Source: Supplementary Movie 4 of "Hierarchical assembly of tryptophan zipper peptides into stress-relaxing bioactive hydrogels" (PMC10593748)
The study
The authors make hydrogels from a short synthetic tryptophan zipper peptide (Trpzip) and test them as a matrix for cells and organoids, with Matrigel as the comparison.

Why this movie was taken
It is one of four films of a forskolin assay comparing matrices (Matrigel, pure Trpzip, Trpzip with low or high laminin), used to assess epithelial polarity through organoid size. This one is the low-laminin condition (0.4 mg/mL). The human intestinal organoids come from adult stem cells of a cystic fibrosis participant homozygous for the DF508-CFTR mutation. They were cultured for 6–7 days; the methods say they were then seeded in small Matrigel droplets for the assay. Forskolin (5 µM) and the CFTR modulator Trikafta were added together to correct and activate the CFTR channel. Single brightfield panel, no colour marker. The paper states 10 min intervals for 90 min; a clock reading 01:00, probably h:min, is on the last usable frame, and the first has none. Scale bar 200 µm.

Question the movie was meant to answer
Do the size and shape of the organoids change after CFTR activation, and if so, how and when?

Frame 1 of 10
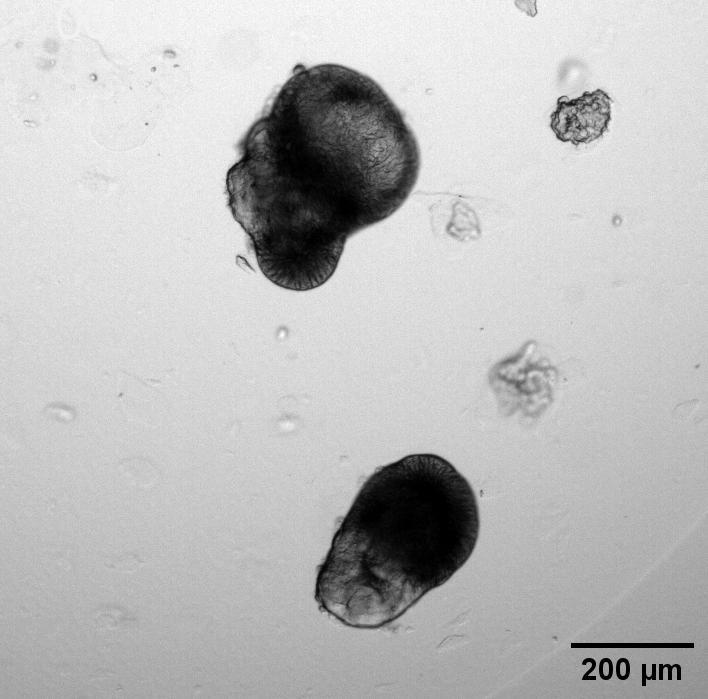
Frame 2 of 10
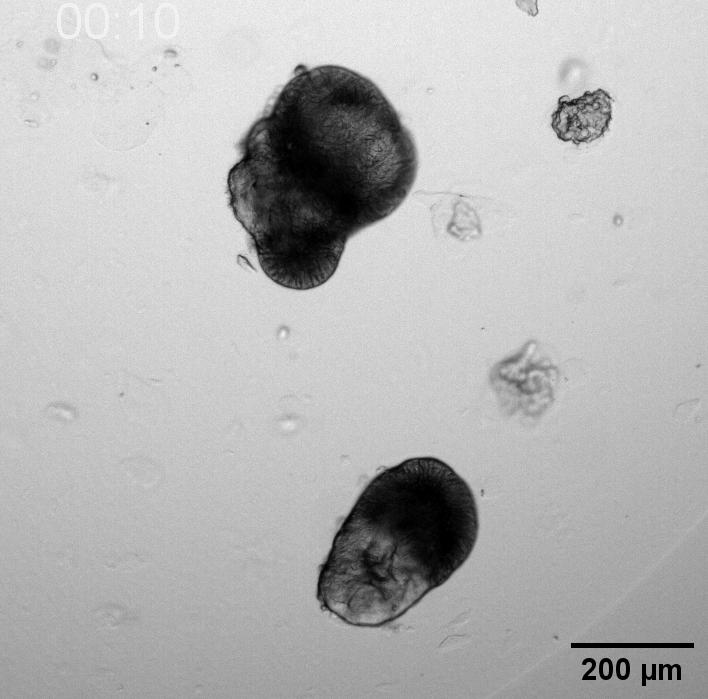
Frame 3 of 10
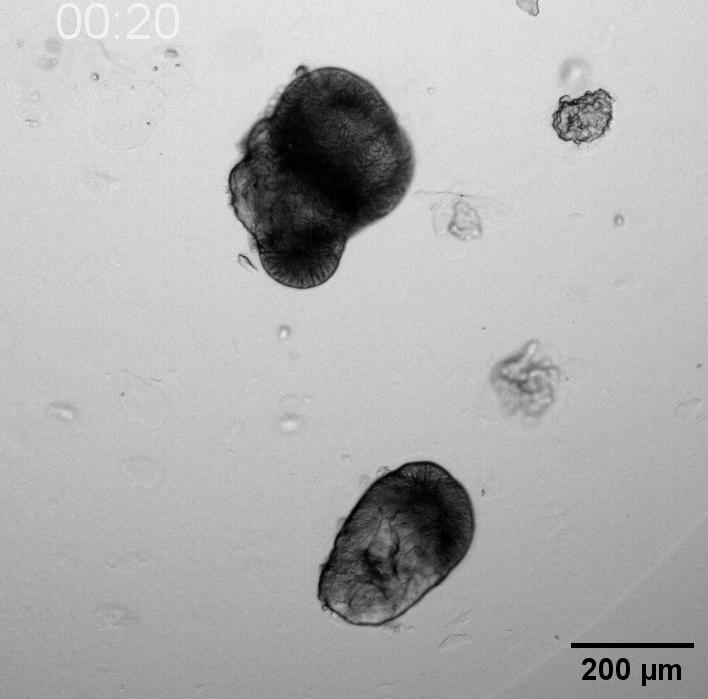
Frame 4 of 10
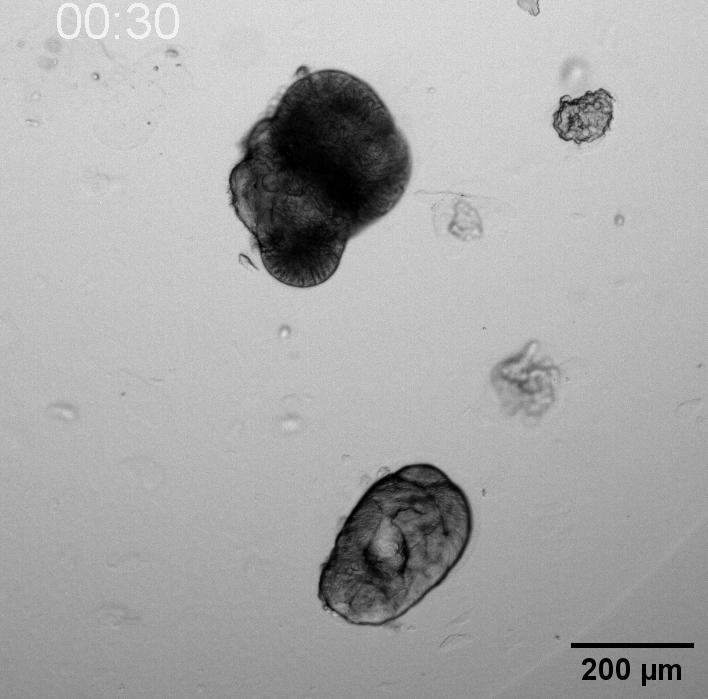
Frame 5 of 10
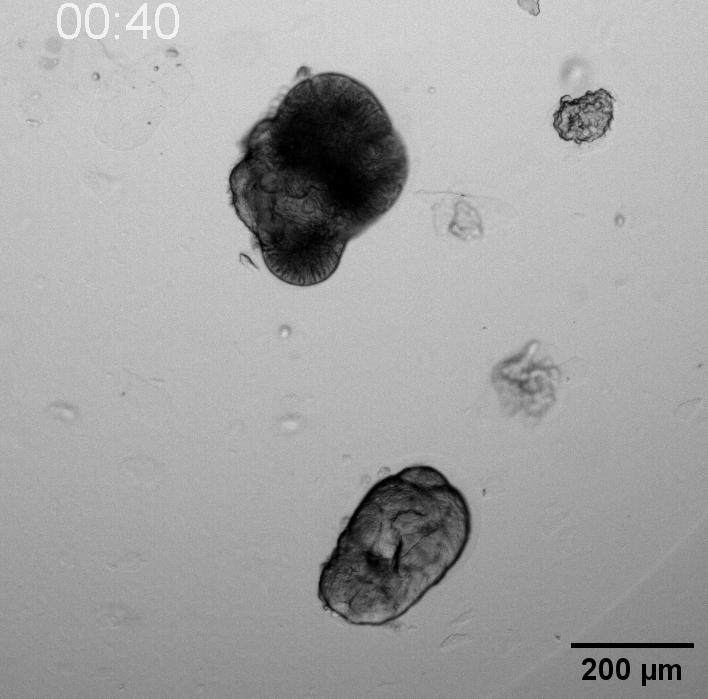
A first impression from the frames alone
A clearing front crosses the lower organoid, and a transient central opening appears and closes as shrinkage stops. The dark core recedes progressively from the translucent end toward the dense tip and is gone by 30 min. A pale central opening becomes obvious at 20-30 min, narrows from 40 min and is nearly closed by 50-60 min. Most area loss falls in the same window, and shrinkage plateaus as the opening closes. Inference: the sac may have vented packed contents or fluid through a temporary gap and then resealed. Alternatively, the opening is a thin patch of wall or a lumen seen end-on that folds shut as the sac deflates. No expelled material is seen outside, which weakens venting but does not exclude clear fluid or loss out of focus.

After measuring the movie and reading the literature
Dark gut organoids turn clear while shrinking
In one film, dark zones of two miniature guts turned transparent region by region while the organoids shrank; in one small bud the tissue clearly cleared in place, nothing was seen to escape through a pale gap that briefly appeared in one of them, and whether the drug caused the clearing is untested.

The film asks whether intestinal organoids from a person with cystic fibrosis change size when CFTR is corrected and opened. The paper scores area. The larger visible change here is optical: dark tissue becomes clear.

Limits first. This is two organoids, one plane, every 10 min, and there is no drug-free film of this condition. The nearest control counts against a drug effect: in Supplementary Fig. 23 one of four untreated Trpzip organoids gains a pale zone within an hour, while none of the three large treated ones clearly does. Cause is untested.

The first reader's description holds. In the lower organoid the dark zone retreats from 177 to 244 um along the axis in 20 min and is gone at 30 min. Rim sectors clear in sequence toward the tip. A pale opening is bright only at 30-40 min. Area falls 15% and levels off. In frames the reader did not see, the upper organoid's bud also clears as the organoid shrinks 20.5%. Its dome does the opposite first, darkening from T 0.30 to 0.06.

Venting is not supported. Half of the area loss precedes the bright opening. The opening never reaches background and has texture inside. Nothing clear appears outside. The upper organoid shrinks with no such opening, and both pure-Trpzip organoids shrink with little or partial clearing. The reader's alternative, a cleft or thin area that folds shut, fits better.

What is clearing? In the upper bud, tall striped cells become transparent where they stand, their texture matching from frame to frame. Flank patches of the lower organoid behave likewise. Its middle and tip match only weakly while they clear, so lost or moved core material remains possible there.

Fig. 5i, the same field with Calcein, shows dark zones dim at the start, the cleared organoid bright at the end and the remaining dark dome dimmer. That suggests cleared cells keep intact membranes. It bears on the review file, where a reviewer read dark, Calcein-poor tissue as dying and the authors read it as light scattering. This film leans toward the authors, by eye and in one field.

Enteroid eversion is reported from about 8 h, too slow to match. Shrinkage itself is expected: forskolin reduces the volume of apical-out pancreatic organoids through CFTR. I found no report of such a clearing front, though the paper prints its first and last images. Interest is modest.

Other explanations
1. VENTING THROUGH A TEMPORARY GAP (about 7%). For: opening and area loss overlap in time. Against: 51% of loss precedes the bright opening; peak T 0.90 with texture inside; change outside is near background (0.007 v 0.006); the upper organoid shrinks and clears without one. Clear fluid or escape out of plane is not excluded.

2. LOSS OR DISSOLUTION OF LUMEN CONTENT OR MUCUS (about 20%, lower organoid). For: core texture does not persist clearly there. Against: the bud wall itself clears.

3. CHANGE OF SHAPE AND THICKNESS (about 20%): deflation, refolding or lumen growth changes the light path. For: the upper dome darkens as it deflates, an inner ring grows, and the pale zone in the untreated organoid comes with a larger lobe. Against: the striped bud clears with little change of form.

4. POLARITY FLIP OR EVERSION after transfer to Matrigel (about 10%). For: eversion expels luminal contents. Against: published first reversals at about 8 h.

5. CELL INJURY OR SWELLING (about 15%). For: regional spread; pale zone also without drug. Against: Calcein bright after clearing.

6. FOCUS, EXPOSURE OR SPLICE ARTEFACT (under 3%): background-corrected, stable debris, opposite changes in the same field.

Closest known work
NEAREST: PMC10593748 (opened; source): endpoint images of this very change in Fig. 5i, plus the static dark/Calcein debate. Left as new: the time course, the regional order, and clearing in place in one bud.
PMC10307727 (opened, passages): apical-out pancreatic organoids lose volume with forskolin, abolished by CFTR inhibitor. Same shrinkage logic; no clearing in the passages read.
PMC6391775 (opened, passages): enteroids evert as a unit and expel contents; first reversals about 8 h. Differs in speed and tissue movement.
PMC13405224 (opened, passages): apical-out spheroids revert by apoptotic cavitation; different cells and mechanism.
PMC5733043 (search abstract only): cell swelling raises light transmission in brain; a lead only.
Searches for organoid clearing and for pore opening with resealing found no match.

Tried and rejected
Uniform fading as sole cause of the front: rim sectors clear at different times. Exposure ramp: removed by background division. Through-hole: T peaks at 0.90 with texture inside. Expelled material: none clear. My earlier lead, CFTR-driven water movement, was cut from 45% to 25% after Supp. Fig. 23. In-place clearing of the whole lower organoid was narrowed after the patch test. Area tracks of pale organoids in other movies broke up and are unused; swelling there is by eye. Bud width by threshold and the first bud box that included its edge are unused. Calcein and Supp. Fig. 23 were judged by eye.

